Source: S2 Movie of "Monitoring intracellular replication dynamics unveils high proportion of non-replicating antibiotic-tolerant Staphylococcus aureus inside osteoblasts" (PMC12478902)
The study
The authors use automated time-lapse confocal microscopy of single host cells to follow Staphylococcus aureus inside the human osteoblastic cell line MG-63, comparing bacterial strains and antibiotic treatments.

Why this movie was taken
It is part of the basic description of how the reference strain SH1000 behaves inside host cells without antibiotic treatment. One MG-63 cell is shown, labelled with CellTracker Red CMTPX (red). The bacteria carry a plasmid for constitutive GFP (green); the GFP area is used as a measure of bacterial population size. Before infection they were also stained with eFluor-450 (blue), a dye that is not renewed and is shared out between daughter cells at each division. Overlap of green and blue looks cyan. Cells were infected at 8 bacteria per cell for 2 h; lysostaphin was then added, and kept in the medium, to kill extracellular bacteria. That addition is time zero. Single merged panel, one frame per hour, clock printed from 1 to 25 hpi (hours post-infection). Scale bar 10 µm.

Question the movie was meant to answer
Do the bacteria inside this cell change in number or in dye signal over about a day, if so when and how quickly, and what happens to the host cell?

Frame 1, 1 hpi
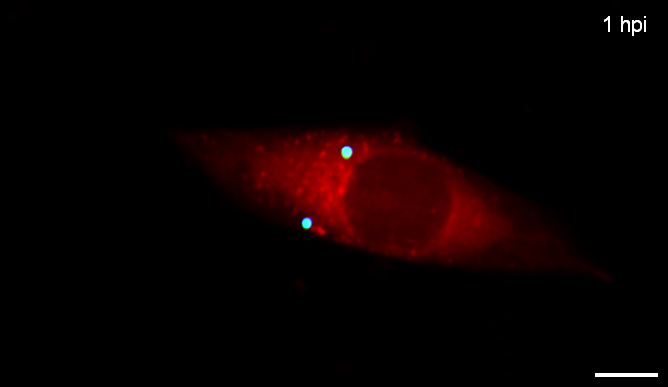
An MG-63 osteoblast-like cell is hosting a very small *S. aureus* inoculum that has divided little, if at all, since it was stained. In non-professional phagocytes like this one, staphylococcal fibronectin-binding proteins are known to bridge to host α5β1 integrin and trigger uptake into a phagosome. That vacuole can acidify and fuse with lysosomes, and the bacteria may die, persist, replicate within it or escape to the cytosol. Lysostaphin cuts the pentaglycine bridges of the staphylococcal wall and enters host cells poorly, so growth seen later should come mainly from internalised bacteria.

The two bacterial labels separate these fates. GFP is made continuously, so its area follows population size, whereas eFluor-450 is halved at each division. Growth should therefore expand GFP while diluting the dye; non-dividing bacteria should keep both.

At 1 hpi two compact foci, each under 2 µm and so probably one coccus or a pair, carry strong GFP and eFluor together. One lies beside the nucleus; the other sits at the cell margin, where a single merged view cannot prove it is inside. The host looks healthy: spindle-shaped and spread, retaining CellTracker, with an intact oval nucleus and a granular perinuclear cytoplasm, probably rich in vesicles. Neither label shows which compartment holds the bacteria.

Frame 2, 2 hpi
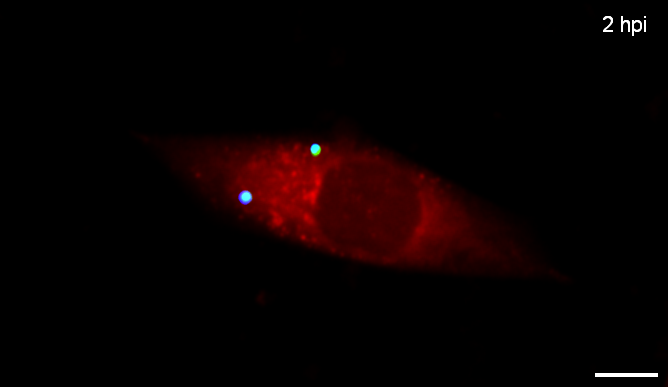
Neither bacterial focus shows growth over this hour: each is still a single spot carrying GFP and eFluor-450, so neither population growth nor dye dilution is evident yet. The bacteria are probably in a lag while adapting to the host compartment, although a stalled or dying coccus could look the same this early. In the focus that began at the cell margin, GFP now fills only about two-thirds of the dye area, but its GFP has not shrunk; the dye spot has become larger. A dye that cannot be renewed can only look larger through a change of focus, so this mismatch does not show division or GFP loss.

That focus now lies within the granular cytoplasm, about 5 µm farther from the nucleus toward the cell pole, while its partner has kept its place beside the nucleus. That makes internalisation more likely, though still not certain in a merged view. *S. aureus* has no motility of its own inside cells, so the host probably carried it, perhaps in a vacuole pulled along microtubules. The osteoblast remains spread, with an intact nucleus and no sign of toxicity.

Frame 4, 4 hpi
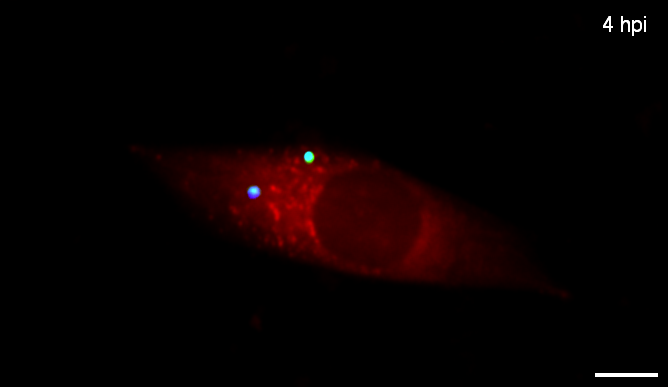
The two bacterial foci are still not multiplying, but their labels are starting to look different. The focus beside the nucleus keeps its GFP and eFluor-450 and stays a single spot of constant size. In rich broth *S. aureus* can double in about half an hour, so bacteria dividing at that pace should by now have enlarged the GFP area and visibly diluted the dye.

In the focus nearer the pole, now the dye-rich one, the GFP core shrinks and dims at 3 and again at 4 hpi, while eFluor-450 falls only slightly. The GFP spot fades outward with a soft edge, whereas its partner stays sharp, so the simplest reading is that this vacuole has drifted out of the focal plane, with a near-saturated dye signal hiding the same effect. Partial GFP quenching in an acidifying vacuole, or damage to the coccus, could also contribute, but nothing here reports pH or viability.

Relative to the nucleus, this focus has come roughly 1.5 µm closer, consistent with host vesicle transport. The osteoblast remains spread, with an intact nucleus and granular cytoplasm, so it shows no visible toxicity.

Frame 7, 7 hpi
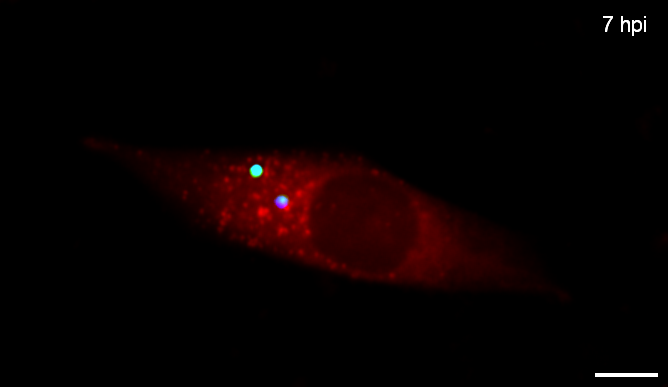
The GFP-rich *S. aureus* focus gives the first hint of growth, while the osteoblast keeps moving both cargoes. At 7 hpi its GFP area steps up by about a third, from about 2.6 to 3.5 µm², as it changes from an oval to a rounder spot. Its eFluor-450 area rises too, which a non-renewable dye cannot do by itself, so focus or orientation accounts for some of this and division is not shown. Both foci are still single spots.

Relative to the nucleus, the two foci travel in opposite directions: the GFP-rich one leaves its perinuclear site and moves about 8 µm toward the pole, fairly steadily, while the dye-rich one comes about 5 µm inward, mostly between 5 and 6 hpi. Such independent movement probably reflects separate vacuoles on microtubules, pulled by kinesin or dynein.

The GFP of the dye-rich focus partly recovers at 5 and 6 hpi and is weakest at 7 hpi, always with a soft edge, which fits a vacuole moving in depth better than progressive damage. It overlaps a CellTracker-bright granule at 6 hpi, perhaps a vesicle contact, though fusion is unproven. The host's nucleus is intact and its pole still extended, without visible toxicity.

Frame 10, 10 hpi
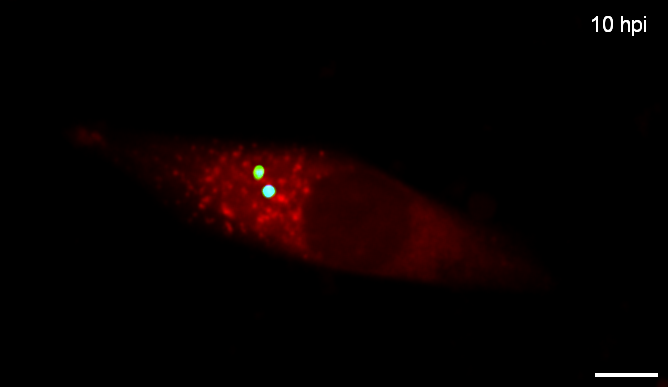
The bacterial GFP signal is beginning to rise in this cell. The GFP-rich *S. aureus* focus holds the larger GFP area it reached at 7 hpi, and the dye-rich focus roughly doubles its own between 7 and 10 hpi, ending above any earlier value. Together they cover about 6.9 µm² of GFP, some 40% more than the roughly 5 µm² of the first six hours, without a matching rise in eFluor-450. Part of the dye-rich focus's gain is optical, since its soft-edged GFP spot becomes sharp, but it is also larger than when it was last sharp at 1 hpi. Live cocci accumulating GFP, and perhaps enlarging, fit best.

At 10 hpi the GFP-rich focus is oval, about 2.4 µm long, with dye confined to a smaller, dim core. A coccus preparing to divide, or an unresolved pair, could look like this, but one oval frame could also reflect orientation or focus, and no daughters separate.

The foci converge steadily from about 6 to 3.5 µm apart, probably through host vesicle transport. CellTracker granules are more conspicuous, possibly from endolysosomal remodelling, but the osteoblast remains spread with an intact nucleus.

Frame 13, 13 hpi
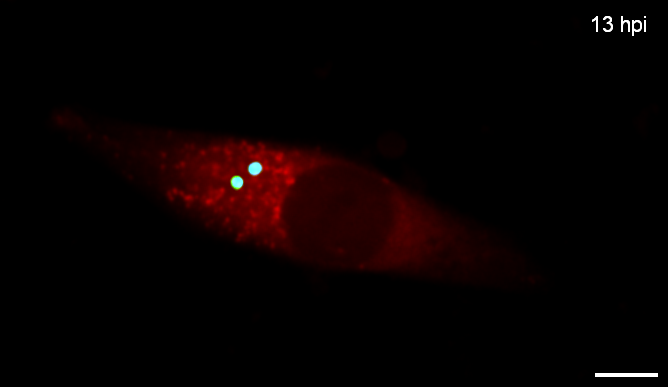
Both *S. aureus* foci now carry more GFP than at the start, though neither has visibly divided. At 11-13 hpi they cover about 7.5 µm² of GFP, half as much again as in the first six hours, and the gain holds hour after hour with both spots round, sharp and about 2.2 µm across. The GFP-rich focus, oval at 10 hpi, is round again by 11 hpi, so orientation or focus explains that shape better than division, but its larger size stays. eFluor-450 still fills most of each focus and covers about the same area as early on, so no dye halving can be read from it, and its apparent recovery after 10 hpi must be optical. More GFP without clear dye loss fits live cocci that are synthesising protein and enlarging slowly; GFP area on a near-saturated display rises with brightness as well as size.

The host keeps moving its cargo: the foci separate to about 5.3 µm at 11 hpi, then approach again to 3.6 µm, exchanging sides across the cell's long axis. This shuffling is probably vesicle transport rather than steady convergence. The osteoblast shifts about 3 µm toward the bacteria-bearing pole, still spread with an intact nucleus, so it is probably crawling slowly and tolerating its passengers.

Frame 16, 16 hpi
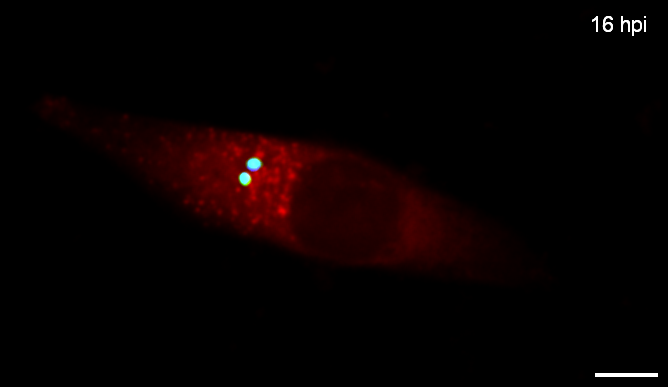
Bacterial growth pauses between 14 and 16 hpi. The two *S. aureus* foci together hold about 7.5 µm² of GFP, the level reached by 11 hpi, and each is still a single spot with GFP and eFluor-450 strongly overlapping, so there is neither further population growth nor repeated dye halving. The signals look near display saturation, which could hide a modest dye loss. The dye-rich focus, now the one nearer the host's long edge, is slightly oval at 16 hpi, about 2.5 by 2 µm with a dye-rich rim. Similar shapes have come and gone before, so by itself this does not show division.

The host brings the two foci together, mostly between 14 and 15 hpi, from about 4 to 2.8 µm, and they then stay nearly touching. Tracking shows they are the original two, not new daughters. Their vacuoles may be docking, but a shared compartment is unproven. CellTracker overlap on the dye-rich focus at 15 hpi is gone an hour later, suggesting a passing vesicle.

The host's bacteria-side tip extends about 2 µm while its nucleus does not follow, so it is probably stretching rather than crawling. It shows no visible toxicity.

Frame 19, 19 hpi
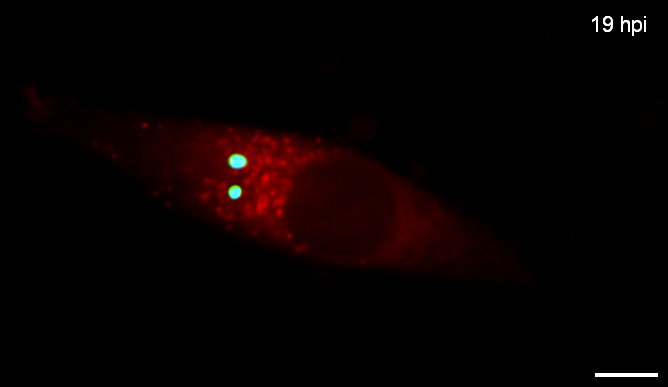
The originally dye-rich *S. aureus* focus grows, probably into an unresolved pair. Between 16 and 17 hpi its GFP area jumps by about 40% and its outline lengthens from 2.5 to 3 µm. The gain lasts through 18 and 19 hpi, with sharp edges that a blurred, defocused spot would not have. Its eFluor-450 area rises only slightly, so GFP now extends beyond the dye by about a third. Its neighbour stays close to its earlier size. By 19 hpi the two foci cover nearly 10 µm² of GFP, about double the first six hours, which puts this population at roughly one doubling in the better part of a day. A coccus enlarging and septating, or two daughters held together, would explain the longer shape; no separate daughters are seen and the near-saturated dye cannot show a halving.

The host draws the foci apart, from 2.7 to about 5.4 µm by 18 hpi and 4.9 µm at 19 hpi. This argues against vacuole docking; they are probably separate cargoes. CellTracker granules lie about 1 µm closer to the nucleus at 19 hpi, perhaps through dynein-driven vesicle transport.

The bacteria-side tip extends about 2 µm while the opposite tip withdraws about 2 µm, so slow crawling may fit better than stretching alone. The nucleus remains intact, without visible toxicity.

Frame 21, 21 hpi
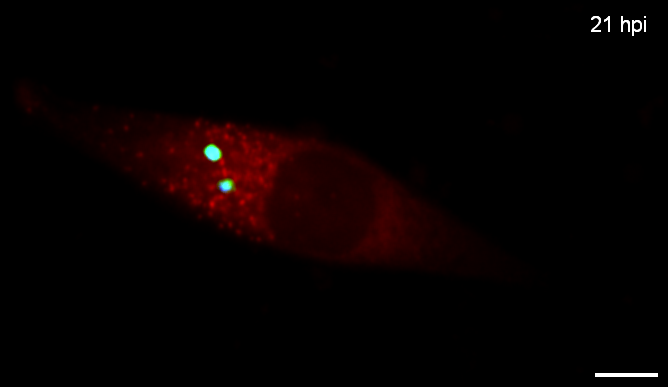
The enlarged *S. aureus* focus keeps its gain but grows no further: its GFP stays near 6 µm², about 3.1 by 2.4 µm, and its long axis turns between hours. A sharp-edged shape that persists while rotating is better explained by a real elongated body, probably a septating coccus or an unresolved pair, than by focus. eFluor-450 fills about three-quarters of it and remains near saturation, so the dye neither proves nor excludes a single division. The total GFP area of the two foci holds at about double that of the first hours.

At 21 hpi its neighbour dims, with dye and GFP peaking on opposite sides. It does not shrink: both labels spread into a soft-edged spot, so the vacuole has most likely moved out of the focal plane. GFP quenching or damage is possible but less likely, because the dye fades with the GFP.

The osteoblast's nucleus advances about 3 µm toward the bacteria-bearing pole, mostly by 20 hpi, and stays intact. It is following the earlier tip extension, which strengthens the case for crawling. Both foci travel with it, separating slightly to 5.6 µm. CellTracker granules stay on the bacteria-bearing side and loosen slightly, probably through bidirectional vesicle traffic in a host that tolerates its bacteria.

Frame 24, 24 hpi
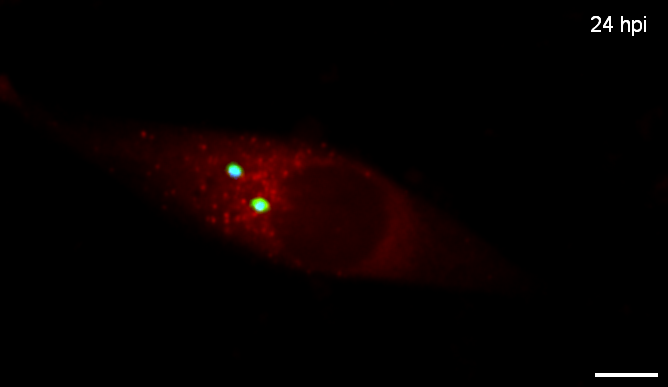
The *S. aureus* population now shows growth in its second focus. The originally GFP-rich one is faint and blurred at 22 hpi, when its vacuole lies out of focus, but at 24 hpi it is sharp again and larger than in any earlier sharp view, about 3.0 by 2.3 µm, with GFP surrounding an eFluor-450 core less than half its area. More GFP around less dye is what enlargement or a first division should give. Dye confined to a small core at 10 hpi reversed within an hour, so dilution is likely rather than proven.

The other focus holds its 3 µm length through 23 hpi, then looks smaller at 24 hpi. GFP and dye dim together and its edge softens, so it has probably left the focal plane; its earlier growth is not contradicted. No daughters separate in either focus.

The host draws the growing focus about 4 µm toward the nucleus, mostly by 22 hpi, probably by dynein-driven transport; the foci separate to about 8 µm, then return to 6.8 µm. The bacteria-side tip extends out of the field while the intact nucleus slips back about 2 µm, so the osteoblast is again stretching rather than steadily crawling. It shows no visible toxicity.

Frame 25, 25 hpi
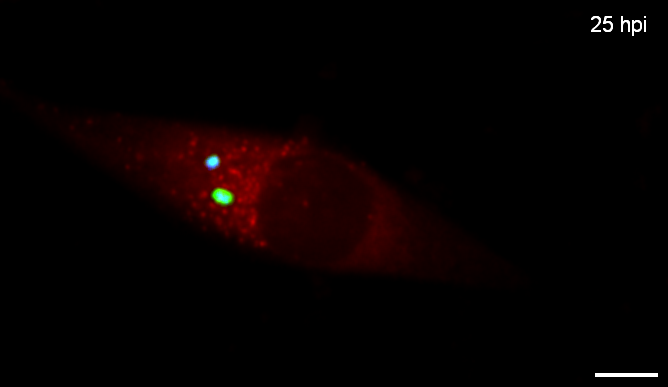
The recording ends with *S. aureus* growing slowly in a living osteoblast. There are still two foci, but their combined GFP area is about 10.6 µm², just over twice that of the first hours, even though one of them is dim and soft-edged and so probably out of focus. Fast replication over 25 h would have filled the cell and erased the dye; here both foci keep eFluor-450. About one doubling in a day, without visible separation of daughters, fits best.

The originally GFP-rich focus makes the latest gain. Its GFP lengthens from about 3 to 3.6 µm and its area grows by a third in the hour. Its dye is elongated, perhaps two-lobed, and weak while its GFP is sharp and saturated, which is the pattern of dye shared across a dividing coccus or an unresolved pair. Unlike at 10 hpi, it has now lasted more than one frame, although reorientation could add to the apparent length.

The osteoblast's nucleus advances about 3 µm toward the bacteria-bearing pole, more than undoing its last retreat, so the host probably crawls intermittently. The growing focus outruns the nucleus by about 3 µm, probably through vesicle transport. The host remains spread and intact, without visible toxicity.

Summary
An MG-63 osteoblast carried two *S. aureus* foci for a day while their combined GFP area roughly doubled and the host stayed visibly healthy. Replication should expand GFP while halving non-renewable eFluor-450 at each division. GFP area stayed near 5 µm² for six hours, rose to about 7.5 µm² by 11 hpi, paused until 16 hpi, and reached nearly 10 µm² by 19 hpi and 10.6 µm² at 25 hpi. The originally dye-rich focus lengthened to 3 µm at 17 hpi; the originally GFP-rich one reached 3.6 µm at 25 hpi, its dye weak and perhaps two-lobed. Both probably became enlarged cocci or unresolved pairs; no daughters separated. The passing GFP losses (3-7 hpi, 21-23 hpi, and the dye-rich focus at 24-25 hpi) have soft edges, so vacuoles leaving the focal plane probably explain them.

The host moved the foci independently: they crossed sides by 11 hpi, nearly touched at 15-16 hpi and separated again. This fits vacuoles on microtubules, although neither compartment nor motor was labelled. The osteoblast extended its bacteria-side tip and moved its nucleus intermittently the same way, remaining spread with an intact nucleus.

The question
The bacteria increase, but slowly. GFP area shows little change until 6 hpi, then rises in steps, with a fitted doubling time of about 20 h. In the paper's exclusively non-replicative example the same measure does not rise; in its fast example it doubles about every 45 minutes between 15 and 19 hpi. Resolved bodies stay at two. eFluor-450 shows no steady loss in total area, but near-saturated display could hide one halving; only the GFP-rich focus at 24-25 hpi shows a dye pattern suggesting dilution. Because GFP area on this display grows with brightness as well as size, enlargement or GFP accumulation without completed division cannot be excluded. A sustained GFP rise argues that the bacteria are alive and making protein rather than recently killed. The host survives to 25 hpi, without rounding, blebbing or lysis. One cell cannot represent SH1000 generally.

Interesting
1. The foci grow at different times: one mainly at 16-17 hpi, the other at 24-25 hpi. Neighbouring bacteria in one host may follow separate growth schedules, perhaps because their compartments differ. Confidence is moderate for the separate timing, low for the cause. Z-stacks every 10 minutes past 25 hpi, with raw intensities, a septum or cell-wall label and a vacuole marker, would test this.

2. The foci move independently, yet from 2 hpi both stay on the granule-rich side of the nucleus. They may ride separate vacuoles in a centrosome-centred endolysosomal network. Confidence is high for the movement, moderate for the mechanism. LAMP1 and tubulin markers, faster imaging, nocodazole and dynein inhibition would test it.

3. The infected host appears to crawl, granule-rich side first. Its nucleus moves about 8 µm between 7 and 25 hpi and its trailing tip withdraws by a similar distance, while faint background spots stay in place; the shift between 1 and 2 hpi is stage drift. A low, slowly growing bacterial load may spare motility and polarity. Confidence is moderate for crawling, low for any infection effect. Tracking infected and uninfected cells with fiducials and a centrosome marker would test it.

